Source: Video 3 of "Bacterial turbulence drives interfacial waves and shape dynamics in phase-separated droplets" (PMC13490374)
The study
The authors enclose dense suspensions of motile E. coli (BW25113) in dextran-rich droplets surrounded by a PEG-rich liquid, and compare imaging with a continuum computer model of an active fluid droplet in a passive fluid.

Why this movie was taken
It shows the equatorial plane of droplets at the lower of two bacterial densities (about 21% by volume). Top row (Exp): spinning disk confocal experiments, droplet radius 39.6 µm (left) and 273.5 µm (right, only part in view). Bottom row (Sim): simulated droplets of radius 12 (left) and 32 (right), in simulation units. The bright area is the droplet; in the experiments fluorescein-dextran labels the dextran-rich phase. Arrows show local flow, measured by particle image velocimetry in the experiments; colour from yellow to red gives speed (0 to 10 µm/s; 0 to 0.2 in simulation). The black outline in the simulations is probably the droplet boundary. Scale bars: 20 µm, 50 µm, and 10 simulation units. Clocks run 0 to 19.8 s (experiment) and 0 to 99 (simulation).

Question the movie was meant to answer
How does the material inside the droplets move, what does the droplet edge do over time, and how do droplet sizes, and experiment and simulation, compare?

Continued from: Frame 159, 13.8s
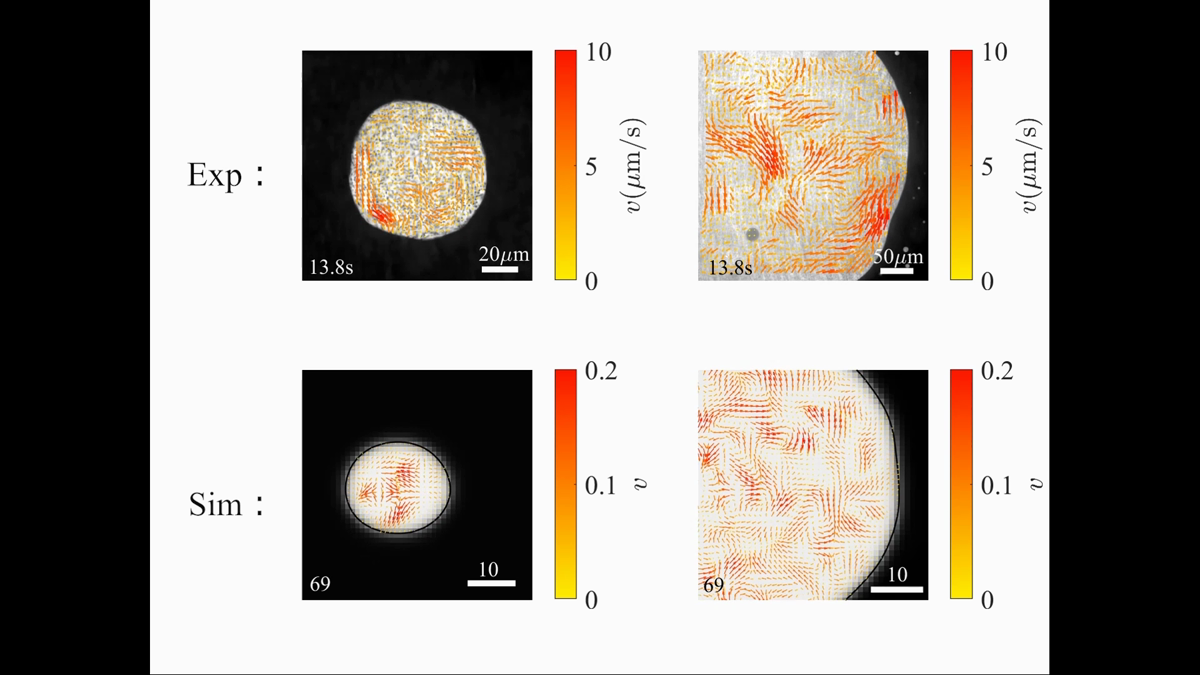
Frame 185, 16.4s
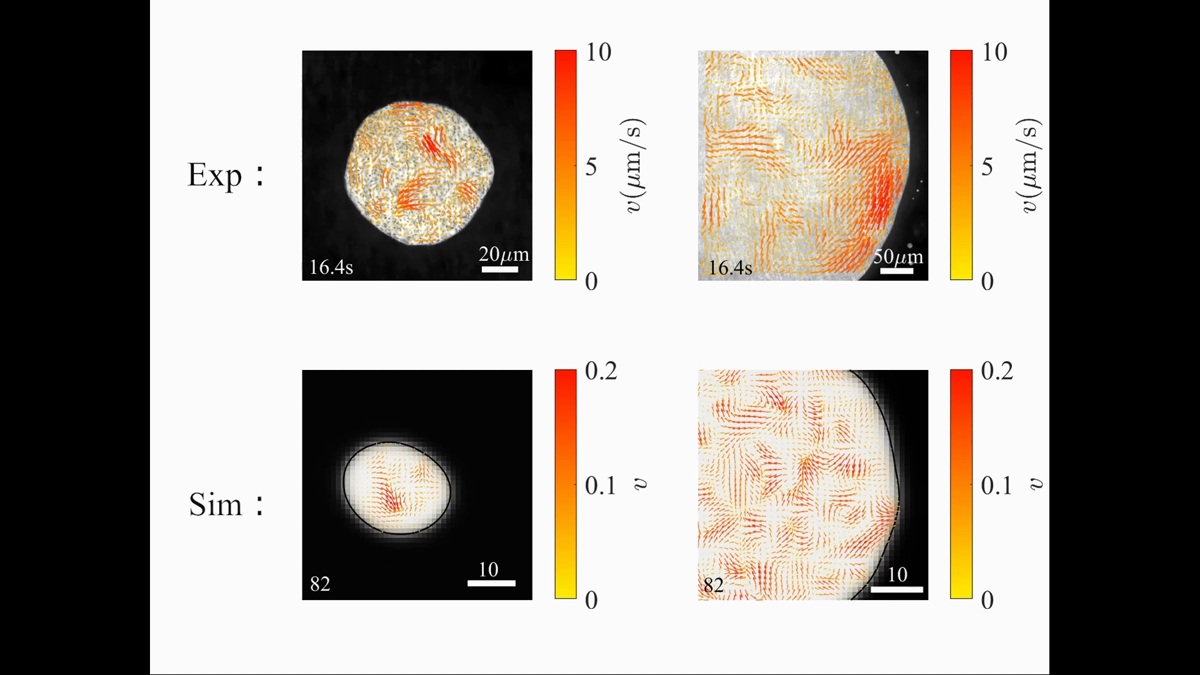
The bacteria in the small droplet turn their flow over twice and end with scattered patches. By 14.6 s one stream runs along the lower edge and another meets the flank opposite the former arc. Flow slackens at 15 s, then a stream regrows from the interior toward the lower edge, and shorter patches remain by 16.4 s.

The interface moves both ways. The flank met by the stream advances by 4–5 µm into a blunt point while fast flow keeps returning there until 15.8 s, so active pushing probably contributes. On the opposite side, a spot on the upper flank sinks by about 4 µm into a clear hollow by 15.2 s, with no fast stream beside it, then moves back out by 16.4 s, after fast patches form nearby. The section widens by about 7 µm and lengthens by about 3 µm, so material is probably also entering the imaged plane.

In the large droplet, the interior jet breaks down and the lower interface jet grows broader, while the edge moves out by 2–3 µm. The field-wide slowing around 15 s occurs in both droplets and recovers within about half a second, so it may be partly a measurement effect. The remaining inclusion fades in place, probably leaving focus.

The small simulated droplet passes through a rounded triangle to a tilted oval; the large one bulges where a stream meets its edge.

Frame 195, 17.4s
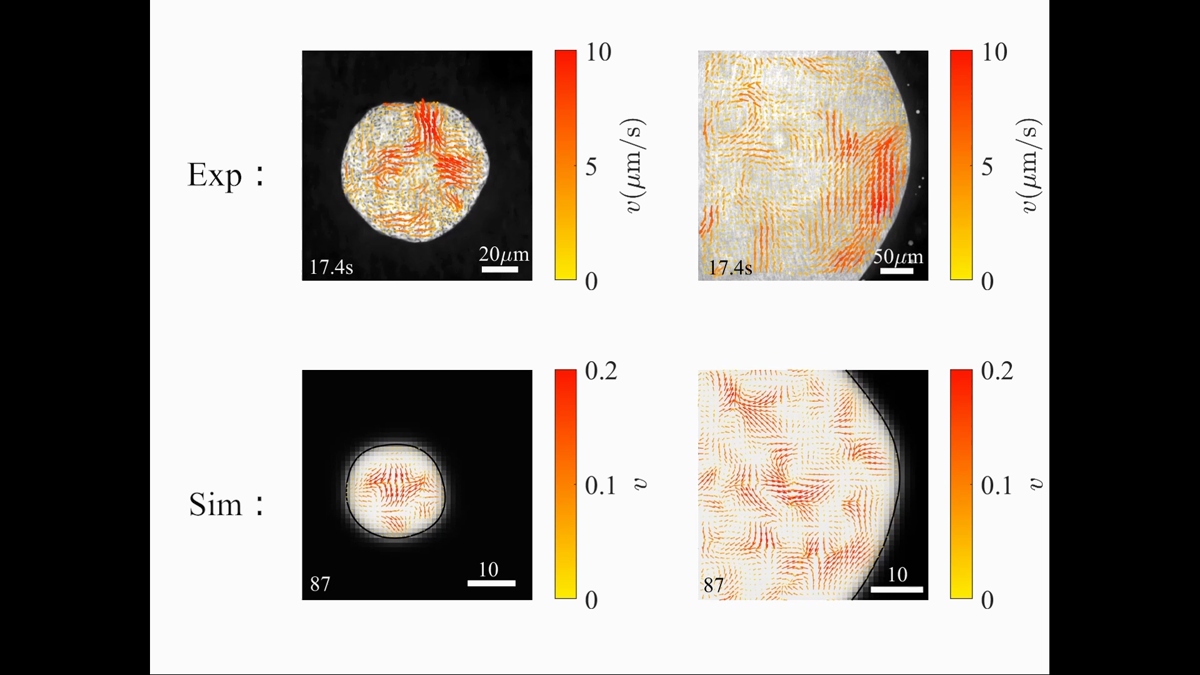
The bacteria in the small droplet gather their collective pushing in the upper half. At 16.6 s a stream bends from the upper edge into the interior, then condenses by 16.8–17.2 s into a compact patch near 10 µm/s. By 17.4 s this patch has become a jet spanning to the upper edge, and a second fast patch has formed near the formerly pointed flank, with weaker streams elsewhere. Lost streams are again replaced within about a second, probably by the same pusher instability.

The blunt point on that flank draws in about 3 µm and rounds off, consistent with tension smoothing it after its stream faded. The opposite flank moves out by a similar amount with little change in width, so drift probably contributes. The upper edge flattens where the jet meets it.

In the large droplet, the lower interface jet persists while an interior stream weakens; the edge barely moves.

The small simulated droplet changes from a tilted oval to a rounded square as its flow spreads across the centre; the large one's bulge smooths as the stream at its edge fades.

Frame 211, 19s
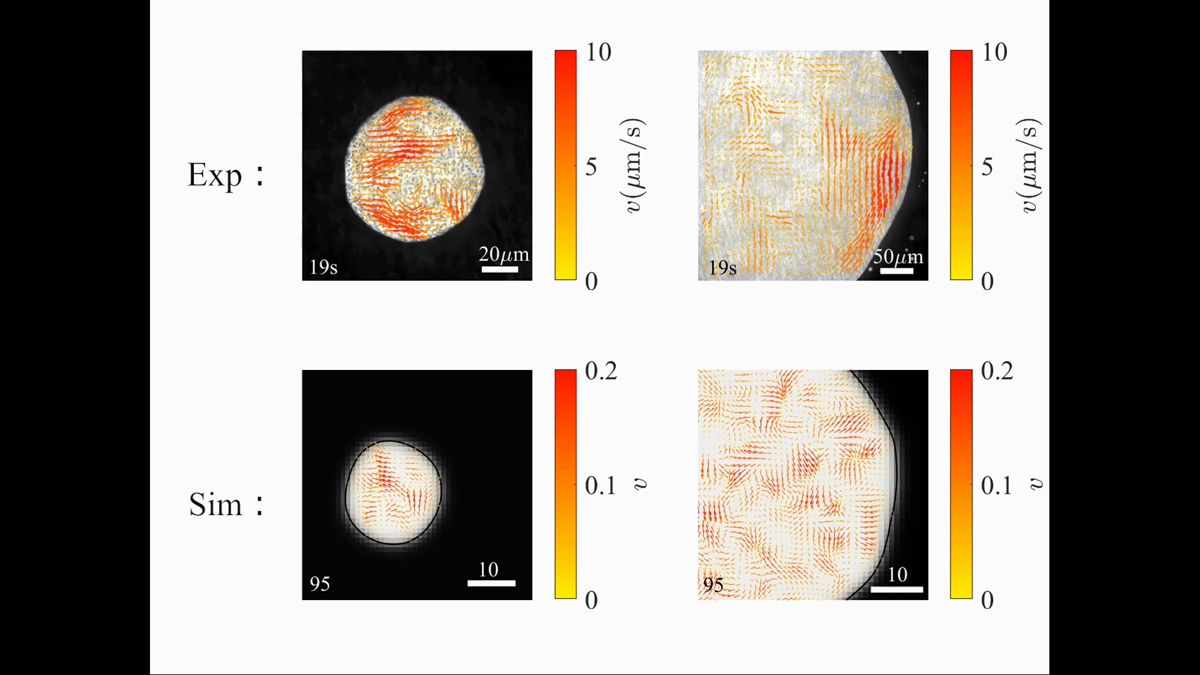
The bacteria in the small droplet lose one set of streams and rebuild another with a different layout. The second fast patch fades by 17.6 s, while the upper jet shrinks to a short patch at the edge by 17.8 s and is nearly gone by 18.2 s. New streams then form along the lower edge and in the upper half by 18.4 s. By 19 s one crosses the interior and another hugs the lower edge, fitting repeated pusher instability.

The flattened top stays flat while the jet meets it, then rises about 3 µm into a dome after the jet fades, as the section narrows by about 4 µm. This is mainly shape change within the plane. Tension probably smooths the flat stretch, with the new flows helping.

In the large droplet, the lower interface jet stays fast, nearing 10 µm/s apart from a dip at 18 s, while the interior remains slow. The edge above and beside the jet moves out again by 2–4 µm, a similar distance to the small droplet's changes but on a far larger radius.

The small simulated droplet splits its flow and grows taller; the large one's flow weakens, then recovers in scattered patches, as its edge flattens at mid-height.

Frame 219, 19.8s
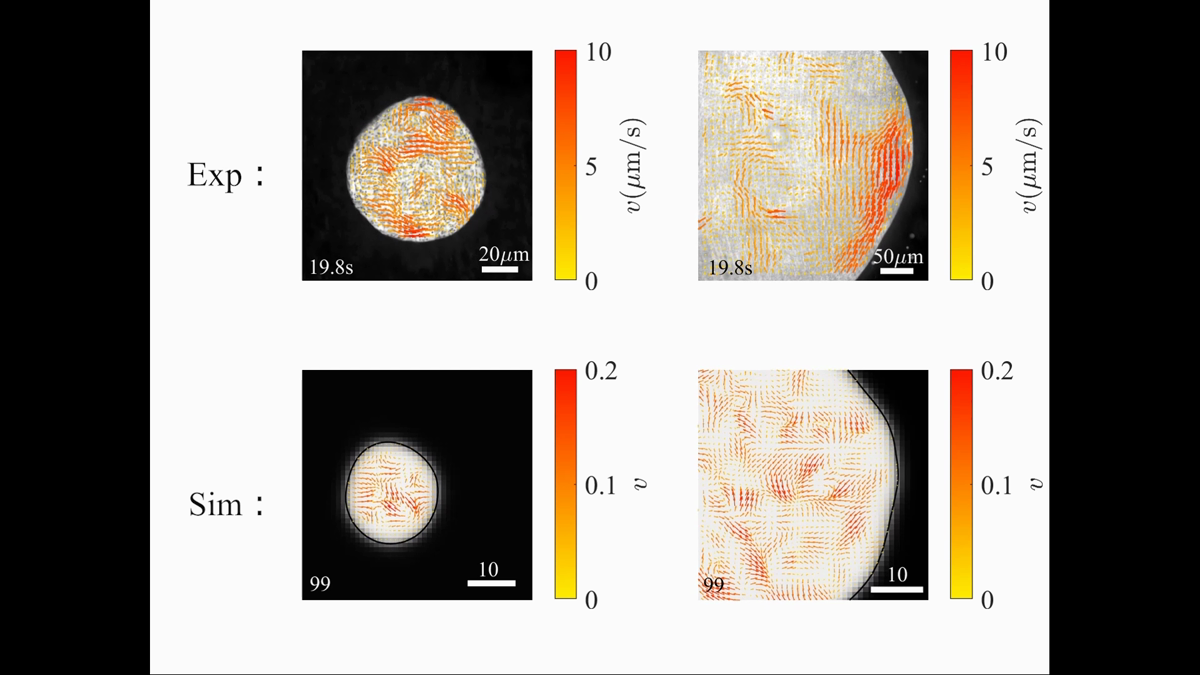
The bacteria in the small droplet break up their streams once more. By 19.2 s the interior stream has shifted toward one flank, linking with the lower-edge stream into a C-shaped band, while a separate fast patch meets the opposite lower flank. The link fades by 19.4 s; the lower stream rallies at 19.6 s, then shrinks to a short patch by 19.8 s as weaker flow arcs toward the opposite upper shoulder.

The interface becomes egg-shaped: the upper shoulder above the former band draws in by about 2 µm and straightens, while the lower flank met by the fast patch moves out by about 3 µm. Height and width stay nearly constant, so this is mainly local reshaping, probably by active stress.

In the large droplet, the lower interface jet persists and the edge moves by only about 1 µm. Over 19.8 s, the small droplet's edge shifts by up to about 11 µm and the large one's by up to about 16 µm, so relative to radius the small droplet moves and reshapes several times more.

The small simulated droplet narrows slightly as its main patch moves lower; the large one's flattened mid-height edge rounds out slightly.

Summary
Swimming E. coli, crowded into dextran-rich droplets, push fluid through their flagella, and their combined stresses probably drive the collective streams seen here. These streams form, bend and break up; from other work, aligned pushers are unstable in this way. The soft interface moves while streams run beside it, though the match is loose: fast flow near the small droplet's edge coincides only weakly with outward movement. Tension probably rounds the edge again.

In the small droplet, a flank stream at 0 s broke up by 1.4 s, and most later streams lasted about a second. An interior stream (5.6–8.2 s) and an edge stream (about 11–13.8 s) lasted longer. The outline formed a bulge (1.2 s), points (3.6, 16.4 s), two hollows (10.2–11.8 and 14.8–16.2 s) and an egg shape (19.8 s), usually changing by 2–5 µm within seconds.

In the large droplet, broader jets lasted several seconds. One beside the lower interface was strong from about 2 to 6.4 s, nearly died away by 9 s, and returned from about 10 s to the end. Another held in the interior from about 5 to 14.6 s. The edge bulged outward by about 10 µm at mid-height by 9.4 s, drew back by about half by 14 s, and bulged again by 19.8 s.

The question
The movie answers partly. Material in both droplets moves in unsteady streams reaching about 10 µm/s (0, 10.8, 19.8 s). The small droplet's edge repeatedly distorts and recovers (4.6, 10.8, 16.4, 19.8 s). The large edge moves as far or farther in micrometres, but several times less relative to its radius, and more slowly. Its middle moved out while stretches above and below moved in (9.4 s), so this is shape change, not only drift.

The simulation reproduces changing flow patches, a strongly reshaping small droplet (tilted oval at 82) and a gently undulating large edge. It does not show the experiment's broader, longer-lived streams in the larger droplet. Its small droplet also wandered by about half its radius, against roughly 5 µm, an eighth of the radius, in the experiment. With one droplet per condition, one plane, no bacteria-free droplet, a partial large outline and no tension measurement, cause and size scaling remain unproven. Brief field-wide dips (15 s) may be partly measurement effects.

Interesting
1. Flow patterns are about 3.5 times broader in the large experimental droplet (correlation length about 41 µm, against 12 µm), while simulated patches are equal in both (about 3 units). Confinement may set stream size more strongly than the model allows; in Bacillus suspensions, typical vortices of 40–50 µm (PMC11929451) would barely fit the small droplet. Only moderately sure, because the flow arrows are also about three times farther apart in the large droplet, so measurement resolution could explain much of this. Test: velocity correlation lengths across many radii, at matched resolution.

2. The large droplet's jet beside the lower interface returned after dying away and then stayed for nearly 10 s, about as long as its interior jet. Bacteria may align along the gently curved interface, which re-forms the stream in the same place. Fairly sure of recurrence, unsure of cause, since persistence is not unique to the edge. Test: image labelled cell orientation near interfaces of different curvature, over longer times.

3. The small droplet's edge formed two hollows. One lay between an interior stream and a flank stream, and filled shortly after the interior stream moved away (10.2–12 s). The other sank by about 4 µm beside slow material (15.2 s). Active stress may draw the interface inward, but a fast stream alongside is not required in this plane, so flow above or below may act too. Tentative. Test: fast volumetric imaging with stream–curvature correlation, and stopping motility to measure relaxation by tension alone.

